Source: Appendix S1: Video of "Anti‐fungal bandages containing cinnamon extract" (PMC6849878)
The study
The authors spin polycaprolactone (PCL) polymer with chloroform extracts of cassia cinnamon into fibrous bandages by pressurised gyration. They place 100 mg of fibres in the centre of Mueller-Hinton agar plates spread with the yeast Candida albicans, incubate at 37°C, and compare them with plain PCL fibres and raw cinnamon powder.

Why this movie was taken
To look closely at a plate carrying cinnamon-extract fibres. The camera pans over the area between the fibres and the fungi, so position changes through the clip; it is not described as a time-lapse. Stills from it are labelled fluorescence microscopy of C1 fibres (6 g cinnamon per 24 mL chloroform). No dye or fluorescent marker is named; the frames look greyscale, in a single panel. Incubation time when filmed, frame interval and scale are not given, and no clock or scale bar is visible in the frames supplied.

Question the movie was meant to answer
What is seen on the plate between the cinnamon-extract fibres and the fungi, and how does it vary with position?

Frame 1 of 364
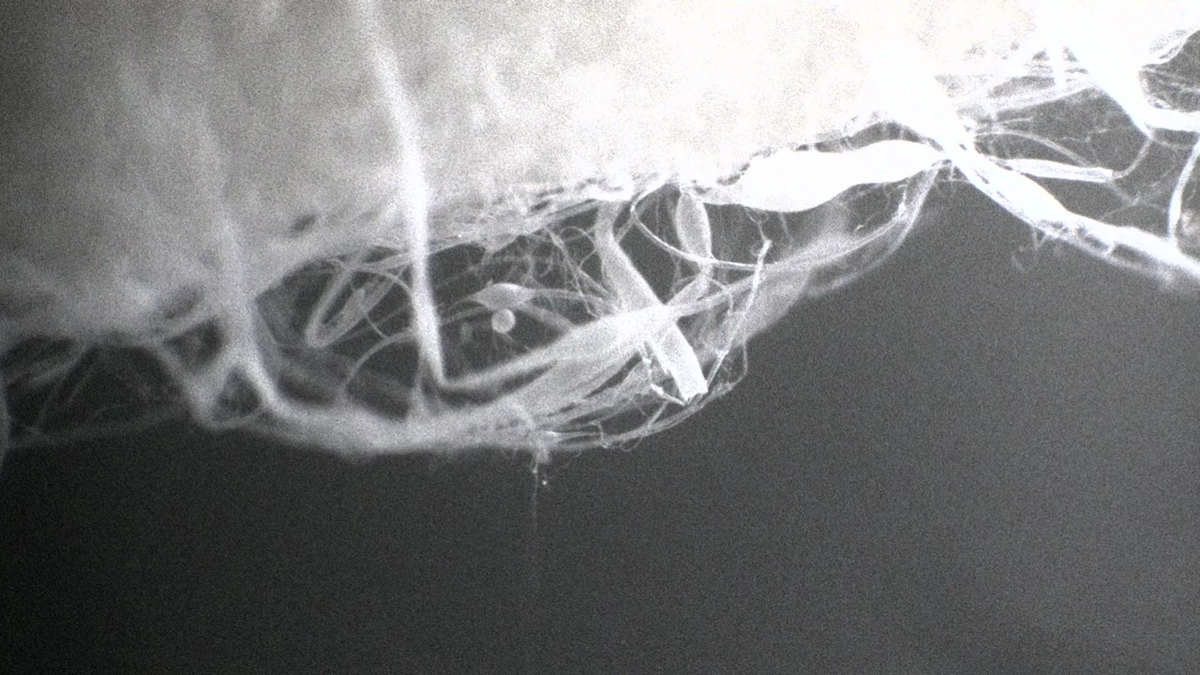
The system is a contest between a drug-loaded polymer mat and a yeast lawn. PCL degrades slowly, so over an incubation the fibres act mainly as a carrier, and cinnamon compounds must leave them through the agar or as vapour; in other work cinnamon bark oil clears *Candida albicans* by either route (PMC7502450). Cassia extract is typically rich in cinnamaldehyde, which in other work damages *Candida* membranes, lowers ergosterol (PMC3847835) and disrupts the mitotic spindle (PMC5807769). Untreated yeast spread on this agar would normally bud into a confluent lawn at 37°C, so the pan asks whether growth is missing near the fibres and where it resumes.

The view starts at the mat's edge. The dense mat gives way to looping strands of very uneven thickness, some with spindle-shaped swellings and one ending bluntly, as expected of spun polymer; the thin threads are therefore not evidence of hyphae. The small sphere among them is probably a polymer bead or droplet, and without a scale it cannot be called a yeast cell. With no dye named, the fibres' brightness may come from cinnamon autofluorescence, scattered light or both.

The agar just beyond the fibres shows no recognisable colonies. That fits inhibition, but unlabelled yeast could be too dim to see here, so the lawn itself is needed for comparison.

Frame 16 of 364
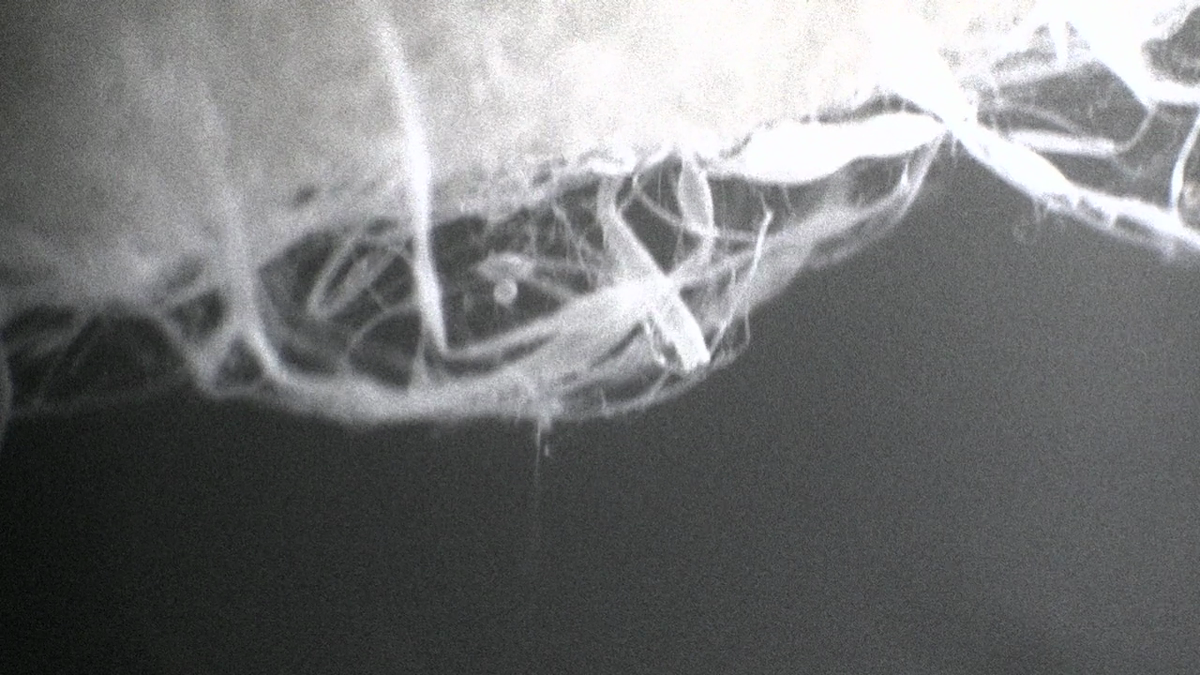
Neither the mat nor the yeast visibly changed over this stretch. The fibres hold still for about ten frames, then the whole mat edge shifts together as the pan sets off toward the open agar. Loops, swellings and the blunt strand keep their arrangement, so the fibres are not swelling, retracting or coming apart. The finest threads fade only because the movement smears them, which should not be read as polymer dissolving.

The small sphere travels with the spindle-shaped swelling beside it and neither drifts nor buds. That fits a bead lodged in the mesh, although a clip this short would probably not catch budding, and a settled cell would travel the same way.

A faint thread runs outward from a small tuft on the mat and is already at full length while the mat is still, so it is a real structure and not motion smear. It is probably a stray polymer filament; its identity is unproven. The narrow strip of agar newly brought into view lacks recognisable colonies. Cinnamon compounds may be diffusing through it, but nothing here reports their concentration, and dim yeast could still be missed.

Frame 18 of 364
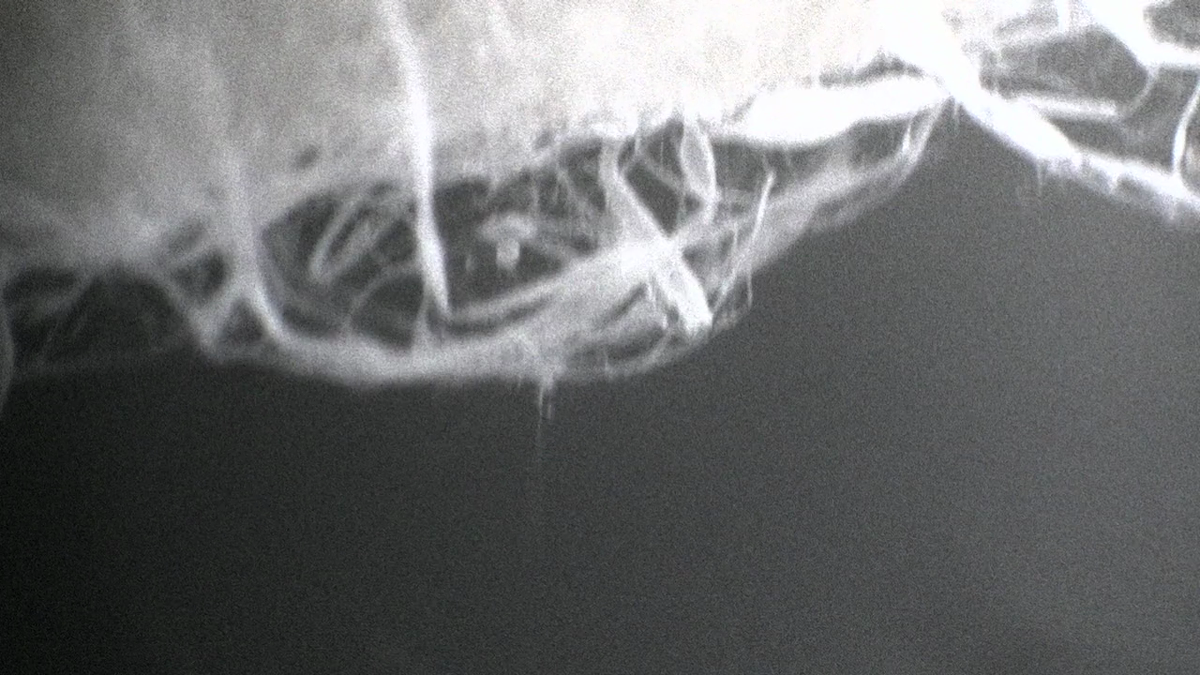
Neither the fibres nor the yeast visibly changed; the mat edge only shifts as one piece while the pan continues toward open agar. The sphere in the mesh briefly looks like a stubby column, which could be mistaken for a yeast cell budding or putting out a germ tube. However, *Candida albicans* typically needs an hour or more for either, and the sphere stretches along the direction of travel just as short parallel "hairs" appear on neighbouring strands, so this is motion smear. The sphere stays beneath its spindle-shaped swelling, still consistent with a trapped polymer bead.

The faint thread leaving the mat keeps its attachment point and extends well beyond the smear on its neighbours, so it is probably a real filament, though polymer and hypha cannot be separated here. The small additional strip of agar shows no recognisable colonies, which adds little evidence for inhibition until the lawn comes into view.

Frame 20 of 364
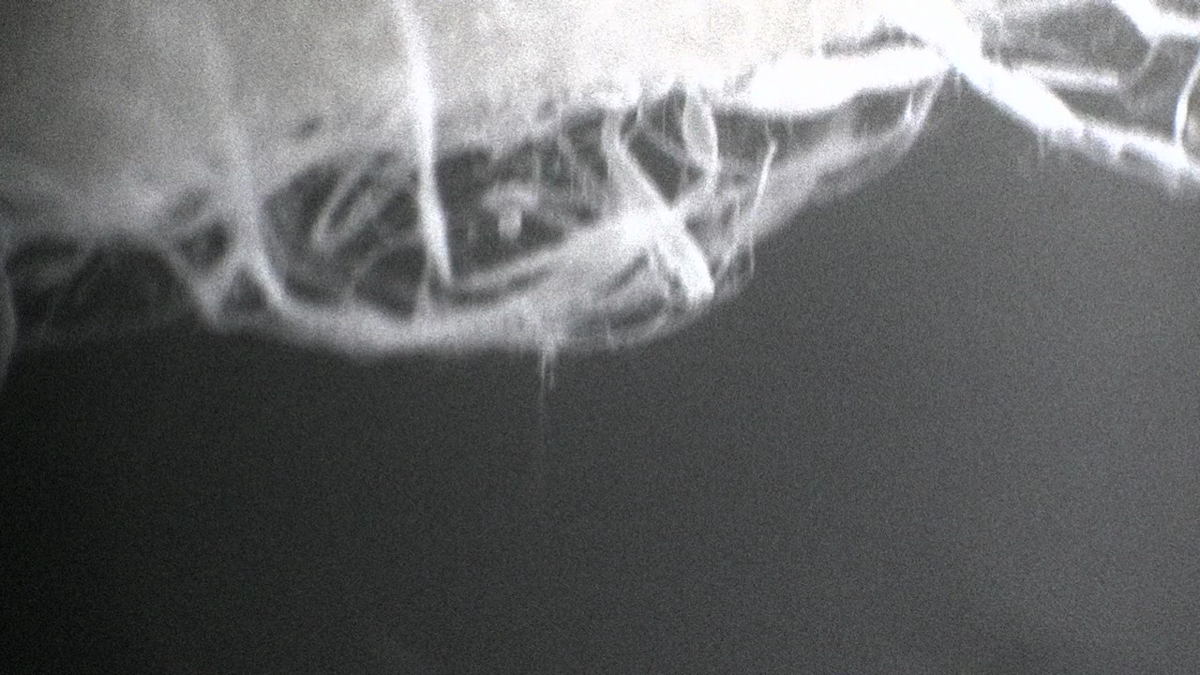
The fibres and yeast show no visible response over these three frames; the mat edge moves steadily out of view as one piece while its loops, spindle-shaped swelling and blunt strand keep their arrangement. The sphere still looks like a stubby column but gets no longer relative to its neighbours, which again argues for motion smear rather than budding or a germ tube.

The agar coming into view still shows no recognisable colonies. Its strongest glow rises toward one side of the field, which points to uneven illumination. Laid over this is a weaker halo that hugs the mat and fades outward, roughly halving within about a fifth of the field's height. Autofluorescent cinnamon compounds leaving the fibres would look like this, but so would fibre light scattered in the agar or glare in the optics, so it does not show release. Diffusing cinnamaldehyde may also give no visible signal at all. Whether the yeast is inhibited here still depends on finding the lawn farther out.

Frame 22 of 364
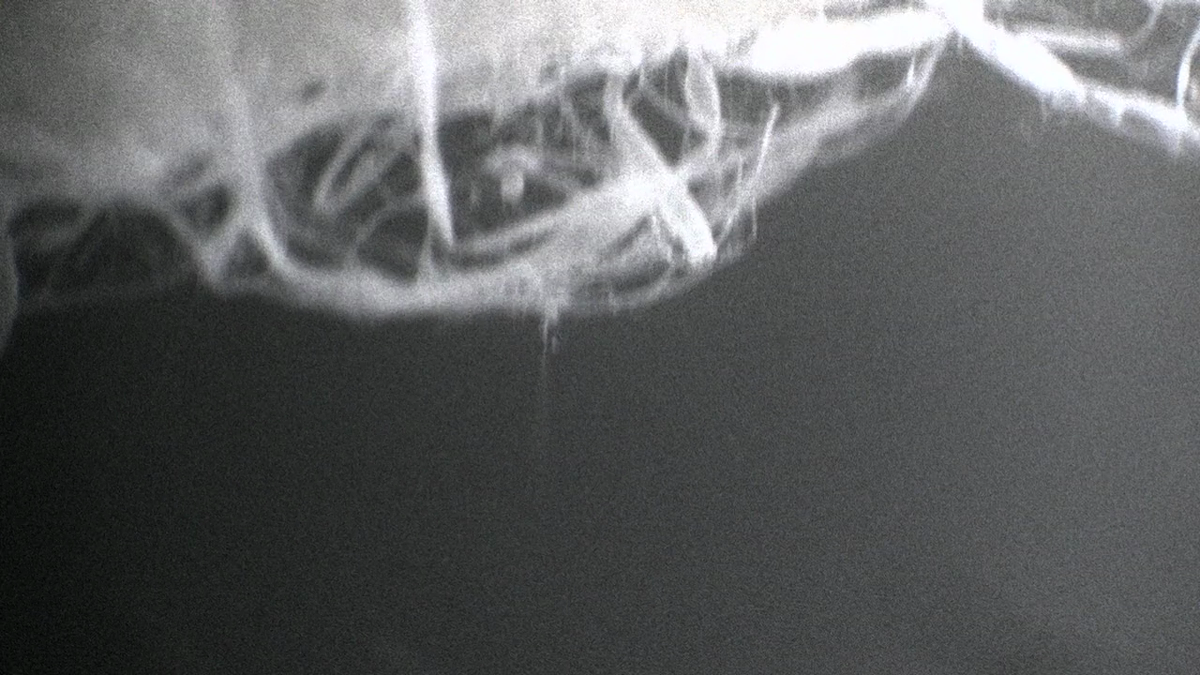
Neither fibres nor yeast visibly respond in these three frames; the mat edge keeps leaving the view as one piece at a fairly steady pace. Its loops, swellings and blunt strand keep their spacing, so there is no sign of the polymer swelling or breaking up. The sphere remains a stubby column of about the same length, again consistent with a trapped bead smeared by the pan.

The faint thread does not lengthen relative to the mat, so it gives no evidence of hyphal growth, which would be hard to detect in so short a clip anyway. It lies almost exactly along the direction of travel, so movement could blur it lengthwise, but it had the same length before the pan began and is therefore a real filament. Whether it is polymer or hypha remains open.

The newly exposed agar still lacks recognisable colonies. That remains compatible with inhibition by diffusing cinnamon compounds, but without a visible lawn it is not proof.

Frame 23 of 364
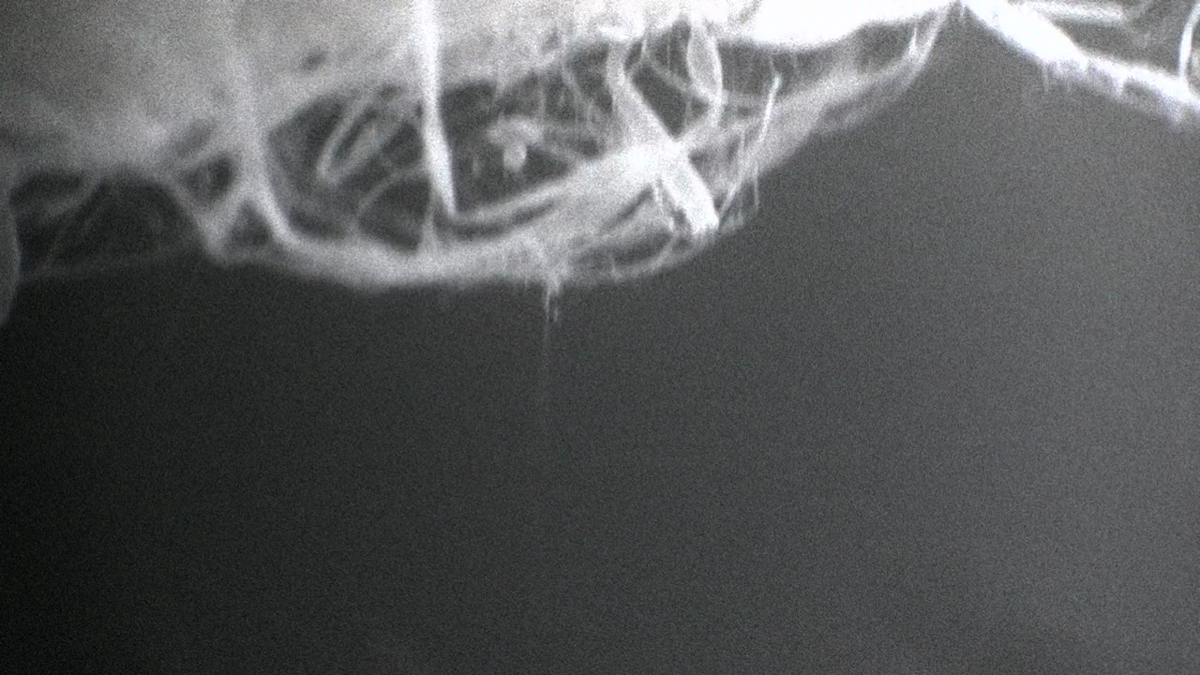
Neither the fibres nor the yeast visibly respond in this single-frame step; the mat edge moves out as one piece and its strands keep their arrangement. The stubby column in the mesh looks rounder again, with only short tails trailing from it. A yeast cell would not make and withdraw a bud or germ tube within a few frames, so this strengthens the reading of a round object, probably a trapped polymer bead, smeared by the pan.

The faint thread leaving the mat keeps its attachment and the length it had before the pan began, several times the distance the mat moves between these frames. As a real filament that does not extend, it could be either a stray polymer strand or a hypha.

The agar just exposed still shows no recognisable colonies, so where *Candida* growth resumes is still unknown.

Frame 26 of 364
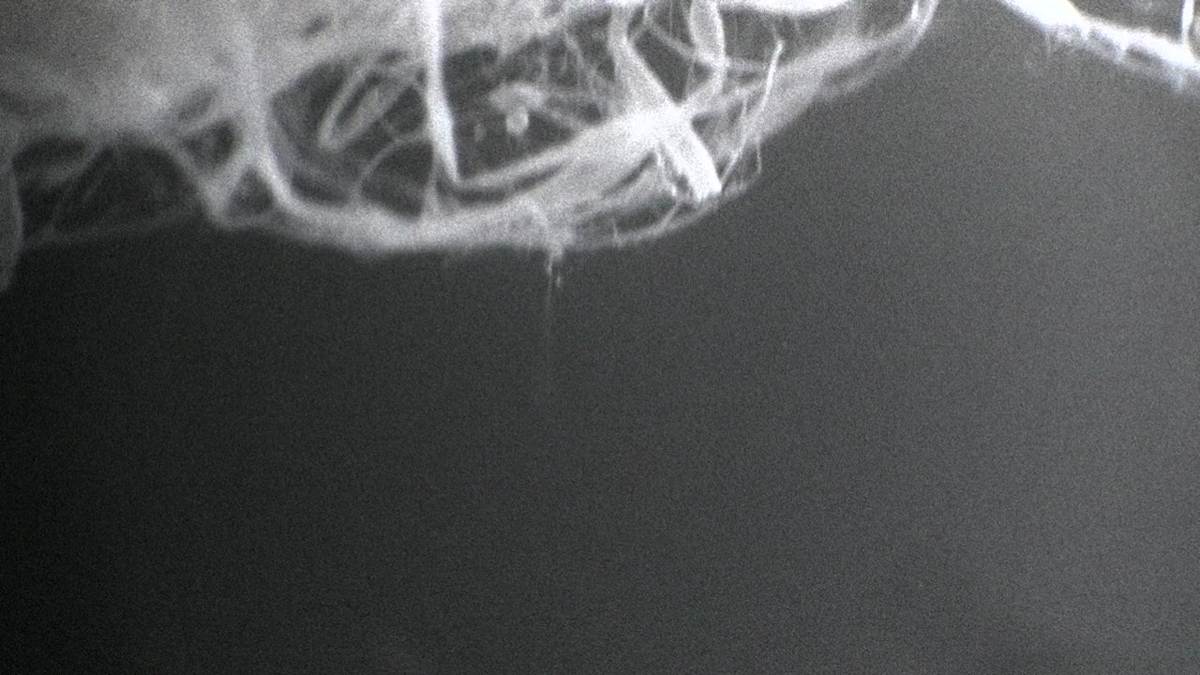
Neither the fibres nor the yeast visibly respond here; the mat edge keeps leaving the view as one piece at a steady pace, with its strands in the same arrangement. The sphere is now clearly round with a faint tail, and it keeps its place under the spindle-shaped swelling. This settles the earlier column shape as smear, and the sphere remains probably a trapped polymer bead.

The faint thread keeps its length and its tufted attachment to the mat while the sphere's smear shrinks, as a real filament should. A stray drawn-out polymer fibre is the simplest guess, but a hypha is not excluded.

The agar's strong side-to-side glow stays fixed in the field while the mat moves, as uneven illumination would. The weaker halo beside the mat instead travels with the mat edge, so it originates there, as scattered fibre light, glare or perhaps autofluorescent cinnamon compounds. The newly exposed agar still shows no recognisable colonies, so the extent of any inhibition remains unknown.

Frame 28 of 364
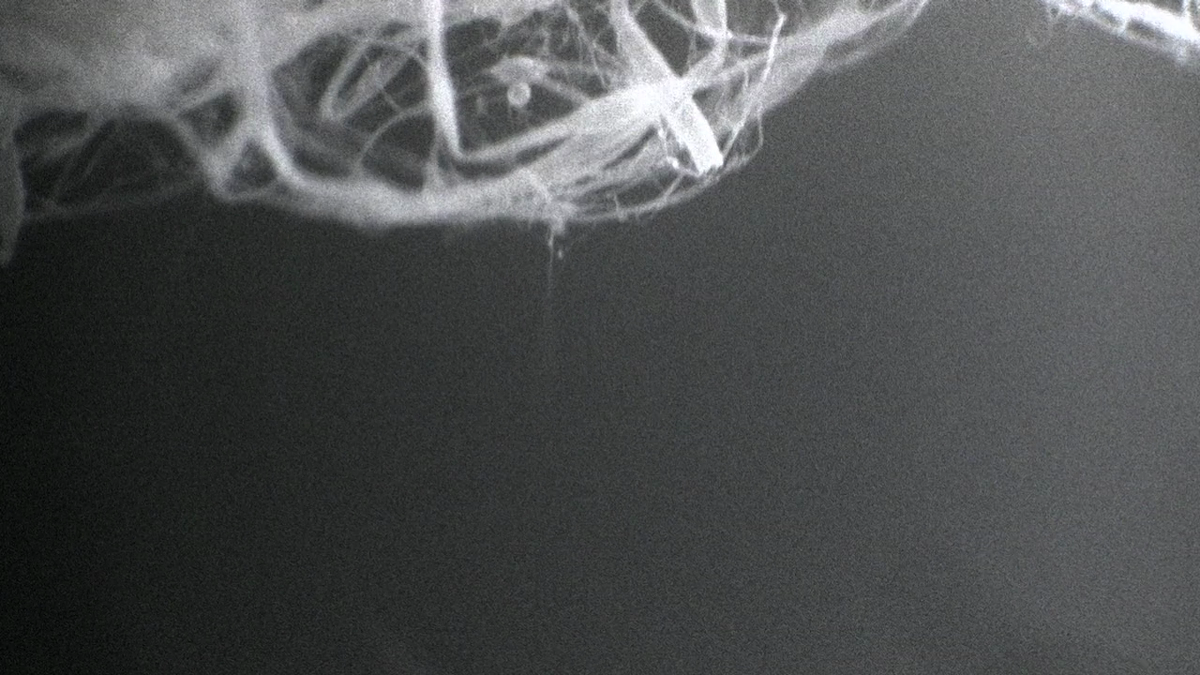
The fibres and yeast again show no response; the mat keeps leaving the view as one piece, with its strands in the same arrangement. As the smear drops further, the sphere shows a smooth, complete outline with no bud or germ tube. That fits a bead, formed when surface tension rounds up polymer solution before it dries. It is almost as wide as some of the neighbouring strands, so without a scale a single unbudded yeast cell is not strictly excluded.

The faint thread is again a crisp line near its tufted base, with a small speck beside it, and it fades outward. It looked the same before the pan began, so the faint outer part belongs to the filament, which probably leaves the focal plane there. Similar short hairs project from strands inside the mat, so a drawn-out wisp of polymer remains the simplest guess over a hypha.

The agar beyond has only indistinct shading and no recognisable colonies, so inhibition remains untested.

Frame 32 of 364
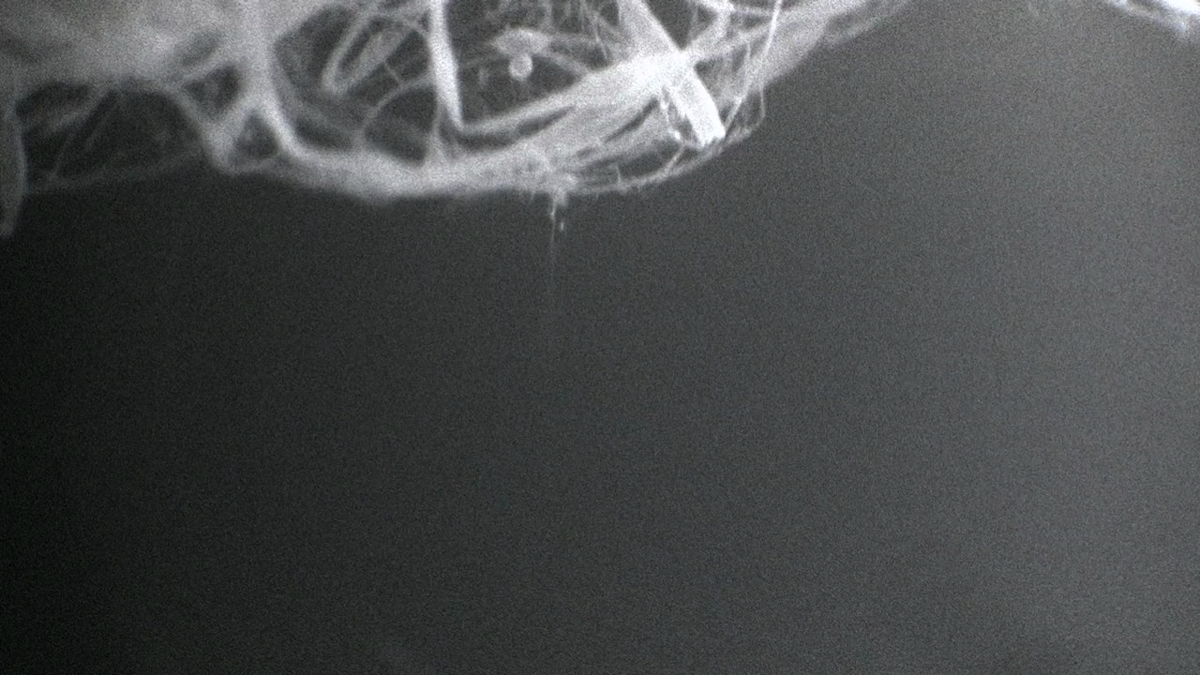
Neither the fibres nor the yeast visibly respond over these four frames; the mat edge keeps sliding out of view as one piece at a steady pace, with its loops and blunt strand in the same arrangement. The round body keeps its smooth outline and its place under the spindle-shaped swelling, still most simply a polymer bead.

The speck beside the tufted thread keeps a constant offset from it, so it is not drifting and is probably stuck to a fine wisp or resting on the agar. A settled yeast cell would behave the same way, and the speck is too small here to show a cell outline. The thread is sharp only near its base and does not extend outward, so there is no sign of hyphal growth, though so short a clip would rarely catch any.

The newly exposed agar still shows no recognisable colonies, so inhibition by cinnamon compounds remains possible but untested until the lawn appears.

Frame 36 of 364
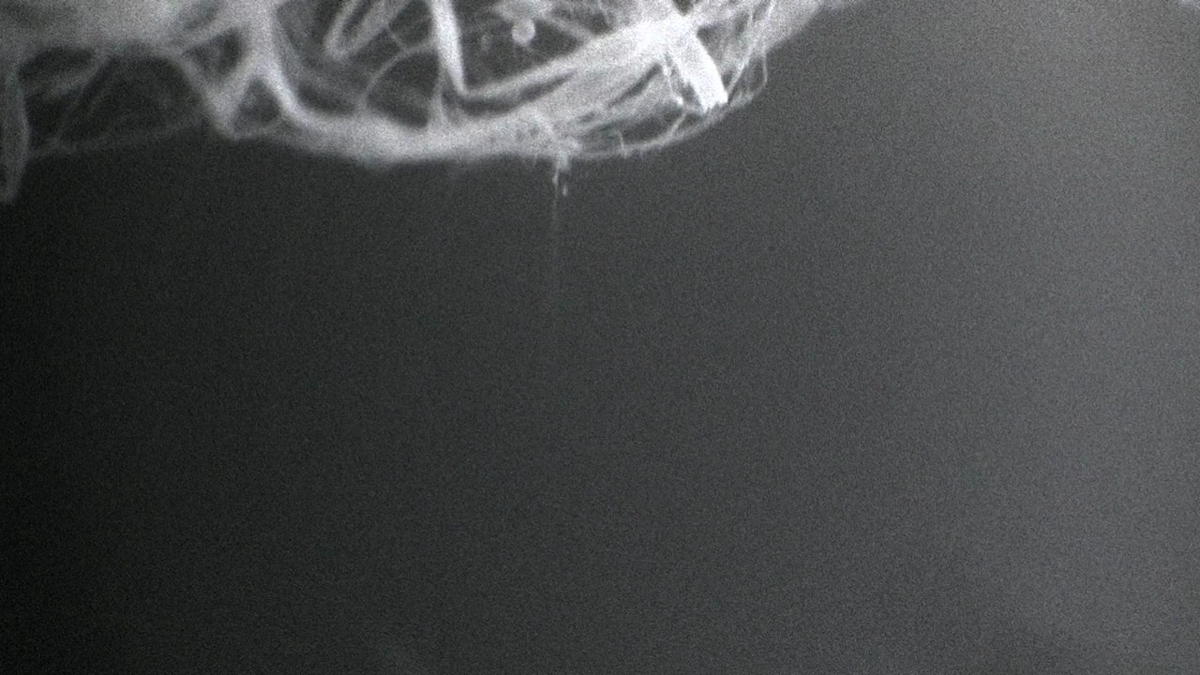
Neither the fibres nor the yeast visibly respond over these four frames; the mat edge keeps sliding out of view as one piece. Its loops and blunt strand keep their arrangement, and the round body and the speck by the tuft hold their places, so nothing is drifting free, budding or breaking up.

The thread is narrow at its tufted base, then widens into a faint blurred band. It had the same form before the pan began, so this is not a trail; a hypha or polymer wisp leaving the focal plane would look like this. Where it ends cannot be judged because it fades into blur, and it gives no evidence of growth.

Faint shading near the far edge of the field stays roughly in place while the mat moves, so it is probably optical rather than the first *Candida* growth. The agar still shows no recognisable colonies, which leaves inhibition untested.

